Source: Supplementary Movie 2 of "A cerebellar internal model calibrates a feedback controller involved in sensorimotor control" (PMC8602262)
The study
The authors show moving gratings to head-restrained zebrafish larvae (6-8 days old), which swim in bouts in response (the optomotor response). Tail movement controls the grating in closed loop, so visual feedback from swimming can be altered. They ask how the brain handles such changes.

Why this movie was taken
It shows one trial of whole-brain light-sheet imaging with simultaneous behaviour. All neurons express GCaMP6s (elavl3 promoter, nacre background; brighter when calcium rises). Left: one optical plane after alignment, 96 µm below the dorsal brain boundary, in grey, with two outlined regions labelled by the authors ROI 1 (sensory, magenta) and ROI 2 (motor, green); ro rostral, c caudal, l left, r right; scale bar 100 µm. Inset: tail camera and grating. Right, drawn over time: grating velocity (mm/s), tail movement (rad) and fluorescence of both ROIs (bar 1 sd); grey bands mark bouts. Forward grating motion is 10 mm/s for 15 s from time 0. The clock runs from -3 s to about 22 s; volumes were taken at about 1.5-2 Hz.

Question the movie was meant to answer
How does neuronal activity in different places relate in time to the visual stimulus and to swimming?

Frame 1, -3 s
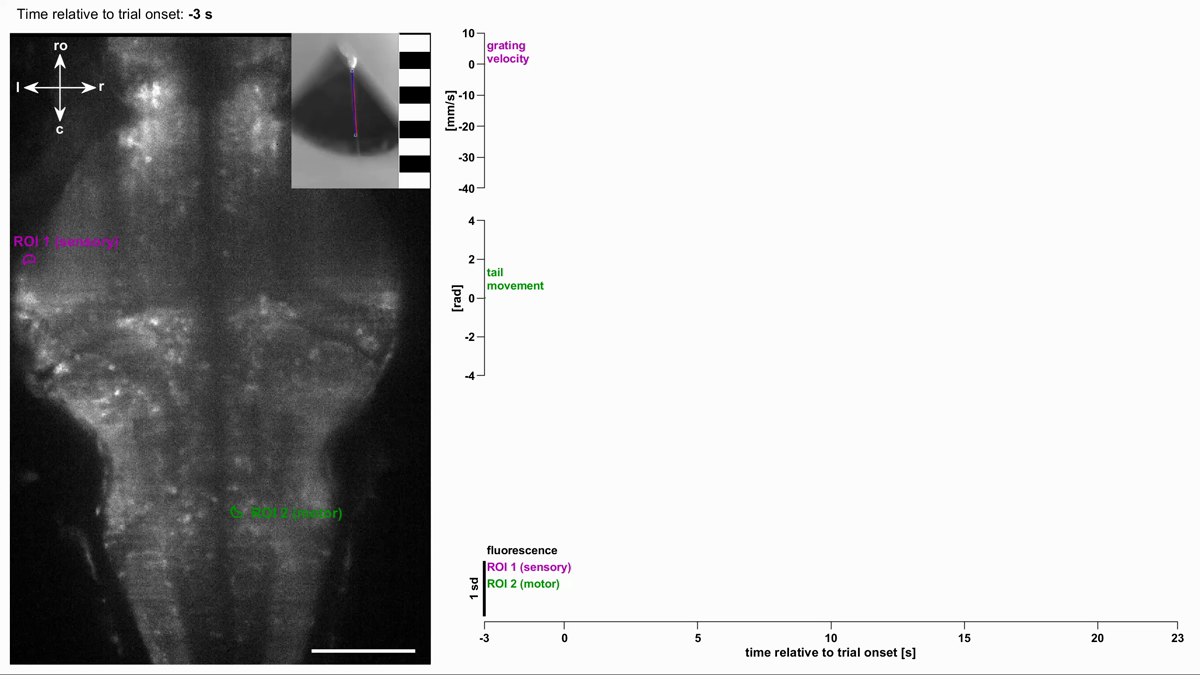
This is the brain of a zebrafish larva that stabilises its position against visual flow. In other work, direction-selective retinal ganglion cells have been shown to report whole-field motion to the pretectum. Pretectal neurons combine the two eyes' signals and drive midbrain and hindbrain premotor cells, including reticulospinal neurons whose axons recruit spinal swim circuits. Each bout normally slows or reverses the flow the fish sees, and here the closed loop supplies that feedback by letting the tail control the grating. The trial will ask which neurons follow forward motion and which follow swimming. ROI 1 (sensory) sits at the left lateral edge of the midbrain and ROI 2 (motor) in the hindbrain just right of the midline, so they probably sample opposite ends of this pathway.

The fish is now at rest, 3 s before forward motion begins. Its tail lies straight, and no velocity, tail or fluorescence trace has yet been drawn. Scattered bright cells stand out in the rostral clusters, at the midbrain–hindbrain border and in the hindbrain, over a dimmer diffuse signal. Some may be spontaneously active, but GCaMP6s expression and cell density also set resting brightness, so one frame cannot separate them. Neither ROI's activity can yet be judged.

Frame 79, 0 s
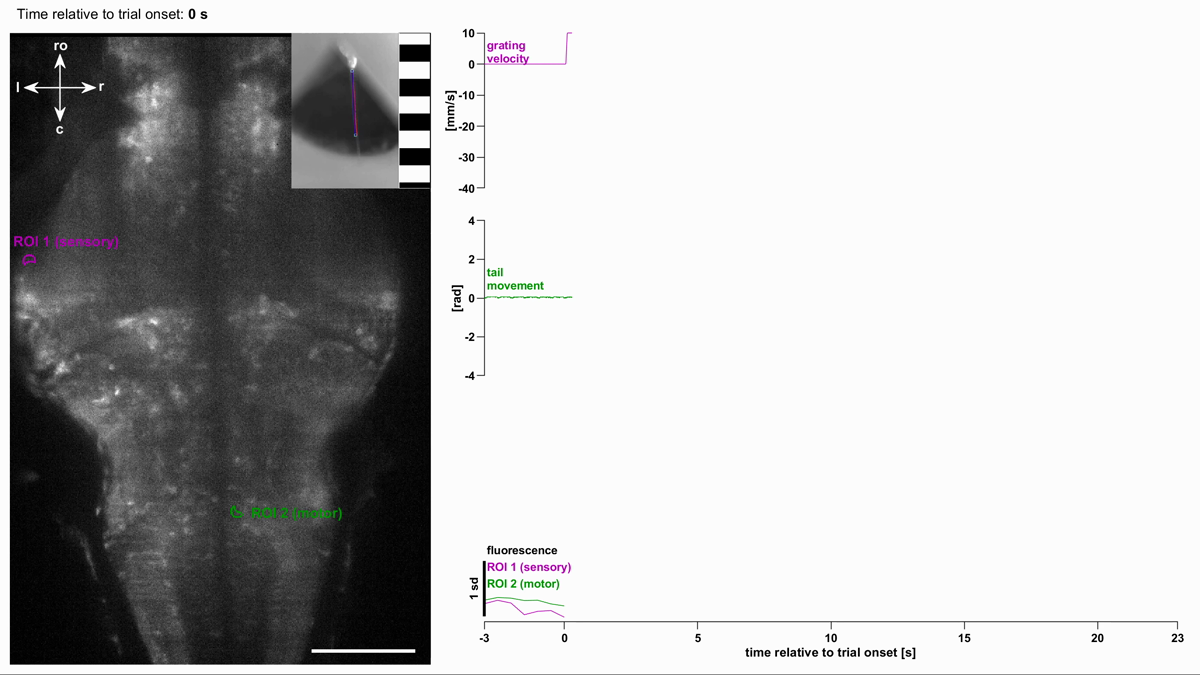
Forward flow has only just reached the fish, and its brain has had no time to answer. For 3 s the grating stood still and the tail stayed straight, so this stretch is the no-drive baseline. The grating has now stepped to 10 mm/s without a bout. Swimming usually lags motion onset by a second or more in other work. Accumulating motion evidence in pretectum and hindbrain is one explanation, but the timing of bouts also fits a memoryless random process whose rate follows the current flow (PMC4436576).

The whole brain is quieting while the fish rests. The sensory ROI drifts down by roughly 0.3 sd, mostly between -2 and -1.5 s, and the motor ROI more gently, by little over 0.1 sd. Medial hindbrain cells, diffuse midbrain signal and the rostral clusters dim alongside them, by about 4 to 10%. So shared a decline, without stimulus or movement, is probably calcium clearing after earlier activity, prolonged by GCaMP6s's slow decay, rather than noise in either ROI. Both fluorescence traces end around time 0, so they hold no response to motion yet. The rostral clusters stay brighter than their surroundings, so that part of their signal needs neither moving flow nor swimming.

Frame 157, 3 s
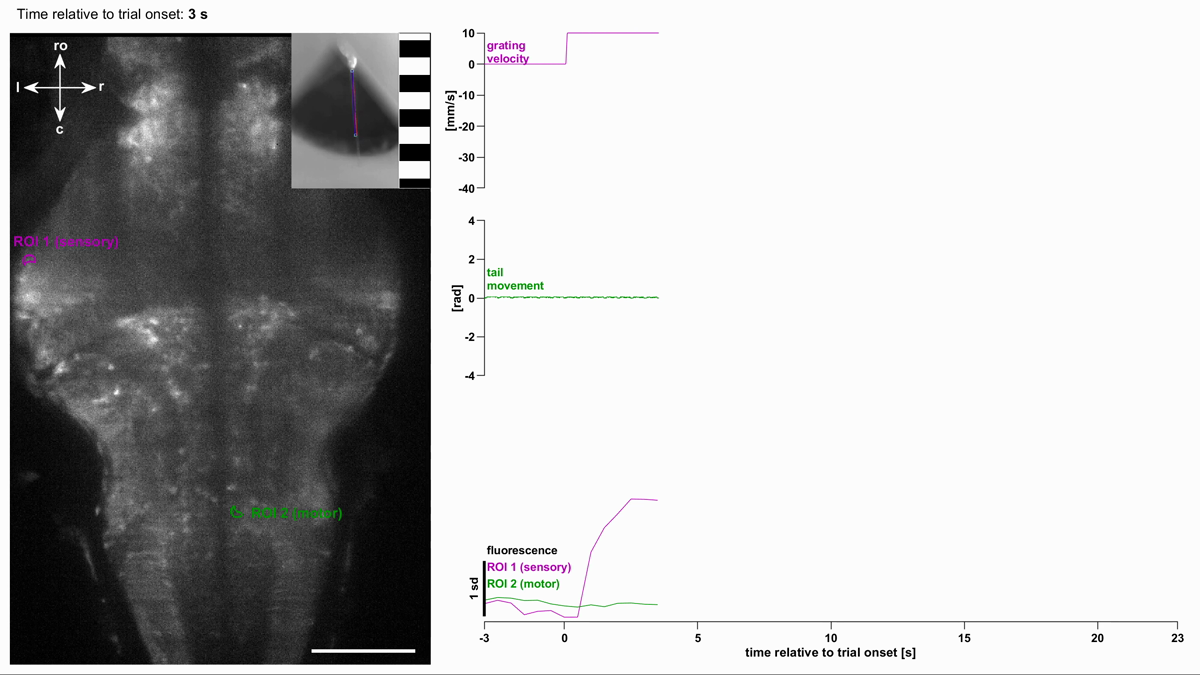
The fish now senses forward flow strongly but has not yet turned it into swimming. Calcium in the sensory ROI stays at baseline through about 0.5 s, climbs steeply by 1 s, then more slowly to a plateau about 2 sd higher from 2.5 s. The tail stays straight and the grating holds 10 mm/s, so this rise follows flow, not movement or its feedback. Around the ROI a patch of the left lateral midbrain brightens by about half, with little change at the mirror position on the right, perhaps because the plane cuts the two sides differently. Steady firing filtered through slow GCaMP6s would give this curve. With about two volumes per second, the lag does not measure neural latency.

The motor ROI stays within about 0.1 sd of its level at motion onset, so flow alone does not drive it, supporting its label. Between these two, cells beside the midline from the midbrain–hindbrain border into the anterior hindbrain respond more slowly on both sides, rising about 10% by 2.5 s and 13% by 3.5 s. They keep climbing after the sensory ROI has levelled off, so they may build up motion evidence toward a bout, as anterior hindbrain neurons do in other work (PMC12963418). The caudal hindbrain stays flat, so the command is probably held back between these stages.

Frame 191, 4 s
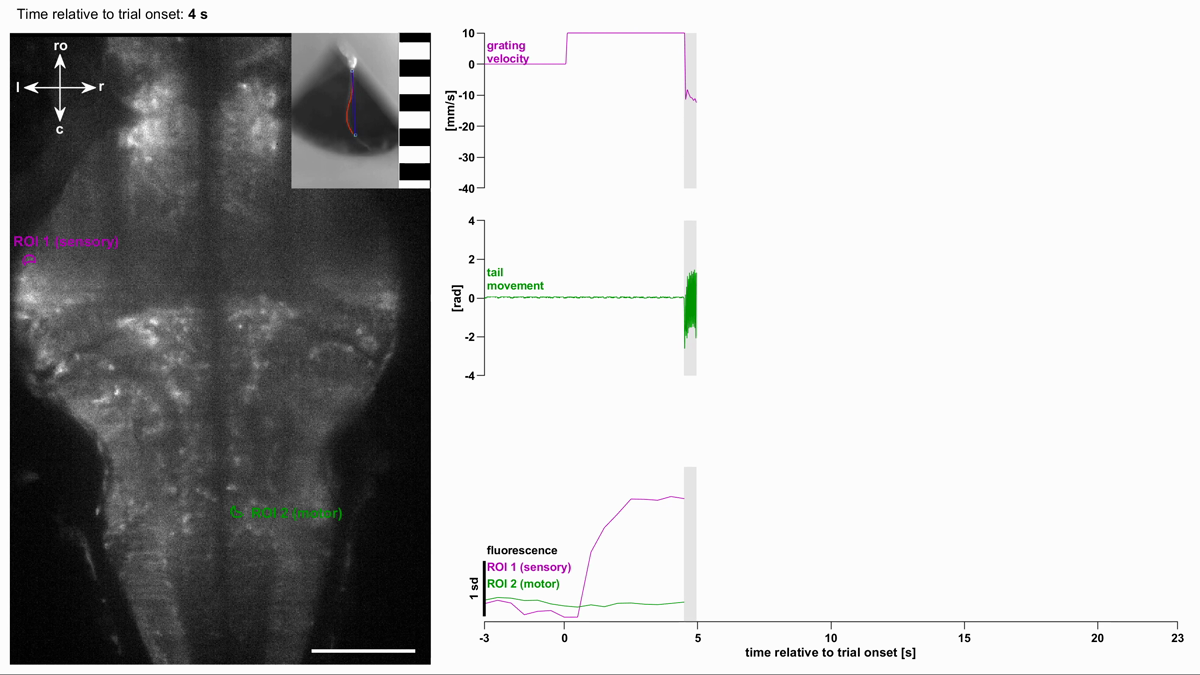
The fish has now turned motion drive into swimming, and swimming into reversed visual flow. After about 4.5 s of forward motion the tail bends strongly to one side, to about -2.6 rad, then beats rapidly between roughly -2 and +1.4 rad. The bout is still running near 5 s. From other work, descending hindbrain commands start such bouts, while spinal excitatory neurons and crossed inhibition alternate the two sides. As the tail beats, the closed loop swings the grating from +10 to about -11 mm/s, then holds it near -8 to -12, so the fish sees itself outswim the flow.

Activity builds between sensation and action before the tail moves. Calcium in the sensory ROI stayed near its plateau for about 2 s before the bout, while cells beside the midline at the midbrain–hindbrain border and in the anterior hindbrain kept climbing on both sides, to about 15–17% above their level at motion onset by 4 s and 19% by 4.5 s. The same indicator reports both, so slow GCaMP6s alone does not explain the continuing climb. It is what gathering motion evidence or preparing a bout would look like, though slower recruitment of more cells under constant drive fits too. The motor ROI shows no clear preparatory rise. Both fluorescence traces stop at bout onset, so neither yet shows the response to swimming or reversed flow.

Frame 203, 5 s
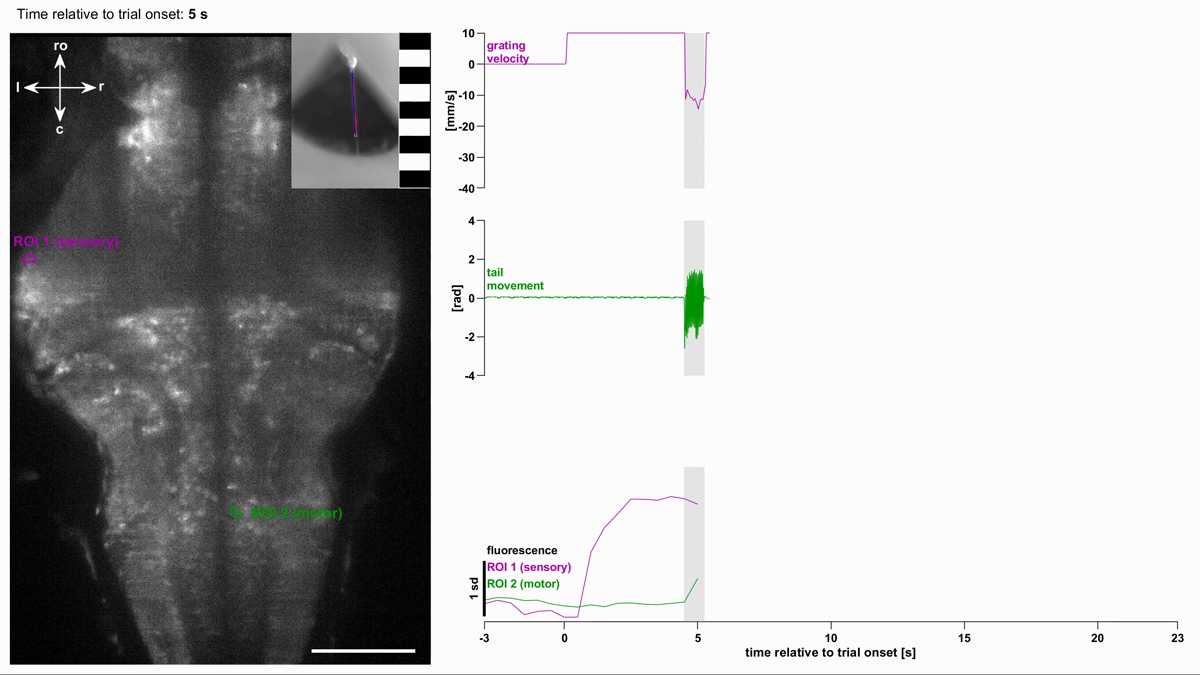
The fish has ended its first bout, and its motor ROI has become active with swimming. The tail beats for about 0.75 s, then straightens near 5.25 s. The grating, driven backward to about -14 mm/s, returns to +10, so the fish is swept forward-stimulated again as soon as it stops.

Calcium in the motor ROI, flat through 4.5 s of flow, rises about 0.4 sd between the samples at 4.5 and 5 s. This fits neurons recruited with the swim command, but reversed flow or sensory feedback from the tail could also drive them. One volume cannot show whether they lead the tail. Several hindbrain cells on both sides also look brighter, though slight tissue movement during swimming could contribute.

Calcium in the sensory ROI slips only about 0.1 sd. Its neurons may have fired less as forward flow vanished, with slow GCaMP6s decay hiding most of the drop, but so small a change is not conclusive.

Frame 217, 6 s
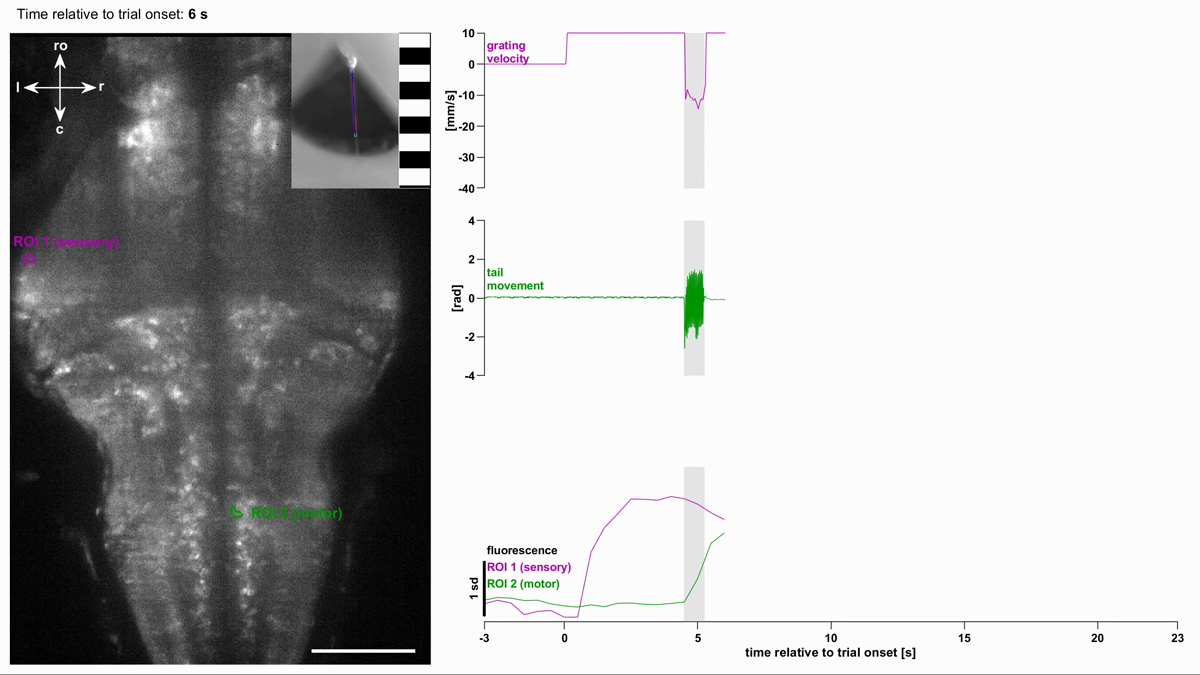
The hindbrain's swim-related activity outlasts the bout in its calcium signal: the motor ROI climbs another 0.6 sd by 5.5 s and 0.2 sd by 6 s, reaching about 1.2 sd above its pre-bout level, although the tail straightened near 5.25 s. Slow GCaMP6s kinetics after a brief burst probably explain this slowing rise, but persistent firing could contribute. Restored forward flow is an unlikely cause, since 4.5 s of the same flow raised nothing. Reversed flow and tail feedback remain possible.

Columns of cells flanking the midline in the caudal hindbrain also brighten on both sides by 5.5 s, nearly doubling in their most caudal part, and stay bright with the tail still, which argues against a movement artefact. They may include descending swim neurons, but a medial stripe of inhibitory glycinergic neurons also fires with swimming in other work (PMC6134141). The change reaches well beyond them: diffuse midbrain signal rises by about a quarter and the rostral clusters by about 15%, so swimming probably engages much of the brain, though scattered light adds to this.

The sensory ROI keeps falling against that rise, now about 0.4 sd below its plateau, even though flow returned to +10 mm/s near 5.3 s. This strengthens the case for a real drop in firing during the bout, with calcium still clearing, though adaptation or swim-related inhibition could also lower it.

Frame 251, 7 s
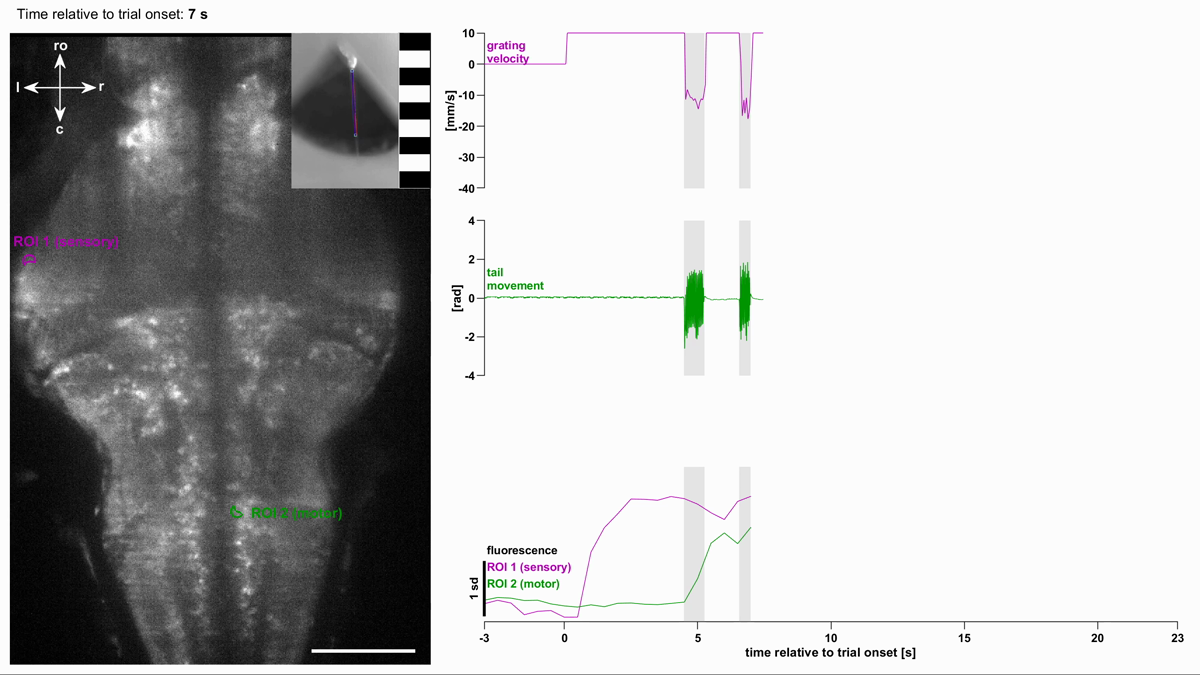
The fish swims again after only about 1.3 s of restored forward flow, against 4.5 s before its first bout. Drive toward swimming may have carried over rather than rebuilding from zero, though if bout initiation is a memoryless random process, as other work suggests (PMC4436576), one short wait could be chance. This second bout is shorter, about 0.4 s from 6.55 s, and the tail beats between roughly -2.2 and +1.8 rad, driving the grating back to about -17 mm/s before it returns to +10.

Before that bout, the two ROIs part ways. The sensory ROI regains about 0.3 sd by 6.5 s and is near its plateau by 7 s. This rebound under the same flow argues against steady adaptation and favours a transient loss of drive during the first bout, although release from swim-related inhibition fits too. The motor ROI falls about 0.2 sd, then rises about 0.3 sd across the second bout. That pattern weakens the case for sustained firing between bouts and fits repeated recruitment, with slow GCaMP6s decay leaving calcium high. Over the same pause, the cells beside the midline at the midbrain–hindbrain border and in the anterior hindbrain hold nearly steady on both sides, which would suit a stage that keeps its drive between bouts. Reversed flow and tail feedback still coincide with swimming, so they remain possible drivers.

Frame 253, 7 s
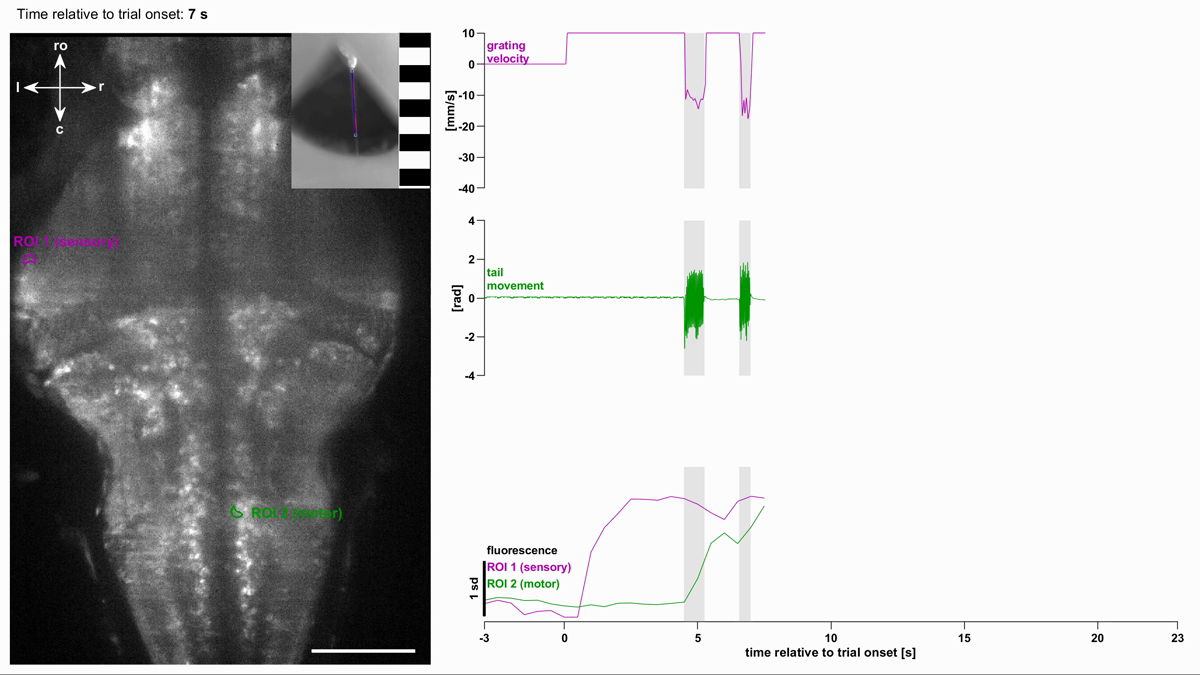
The motor ROI's calcium keeps rising after the second bout, as it did after the first. It gains another 0.4 sd or so between 7 and 7.5 s with the tail straight and the grating back at +10 mm/s. Its total rise since 6.5 s is about 0.7 sd after roughly 0.4 s of swimming, against 1.2 sd after the 0.75 s bout. That is compatible with calcium scaling with bout length, though two bouts are too few to show it, and GCaMP6s lag probably accounts for the late rise. The new increment adds to calcium left from the first bout, putting the ROI about 1.7 sd above its pre-swim level.

Columns flanking the midline in the caudal hindbrain brighten again on both sides while the tail is still, so recruitment probably extends through a bilateral population.

Calcium in the sensory ROI merely levels off near its plateau. The shorter interruption of forward flow may have been too brief to lower it visibly, or a small loss may be masked by its ongoing recovery.

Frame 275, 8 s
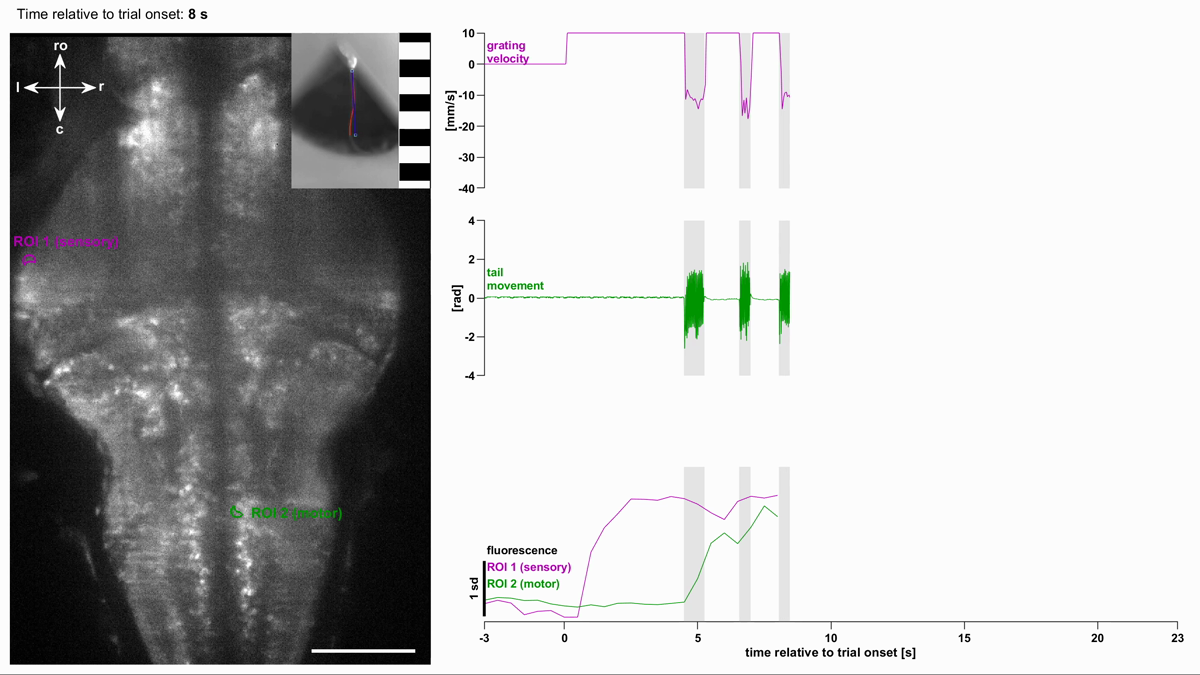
The fish launches its third bout at about 8.05 s, only about 1 s after the second ended, so the first bout seems to have moved it into a state of repeated swimming. The sensory ROI stays within about 0.1 sd of its pre-swim plateau, yet at a similar level the fish had waited about 2 s before its first bout. Motion signal strength in this ROI therefore cannot alone explain the shorter wait; downstream drive may have carried over, the bout threshold may have fallen, or randomly timed bouts may simply have come close together.

Calcium in the motor ROI drops about 0.2 sd between 7.5 and 8 s, under unchanged forward flow and with the tail straight. This second decline just before a bout argues against slow build-up toward swimming there and fits calcium clearing after brief recruitment.

The tail now beats between about -2.3 and +1.4 rad, driving the grating to about -14 and then -10 mm/s. Both fluorescence traces stop near bout onset, so neither ROI's response to this bout is yet shown.

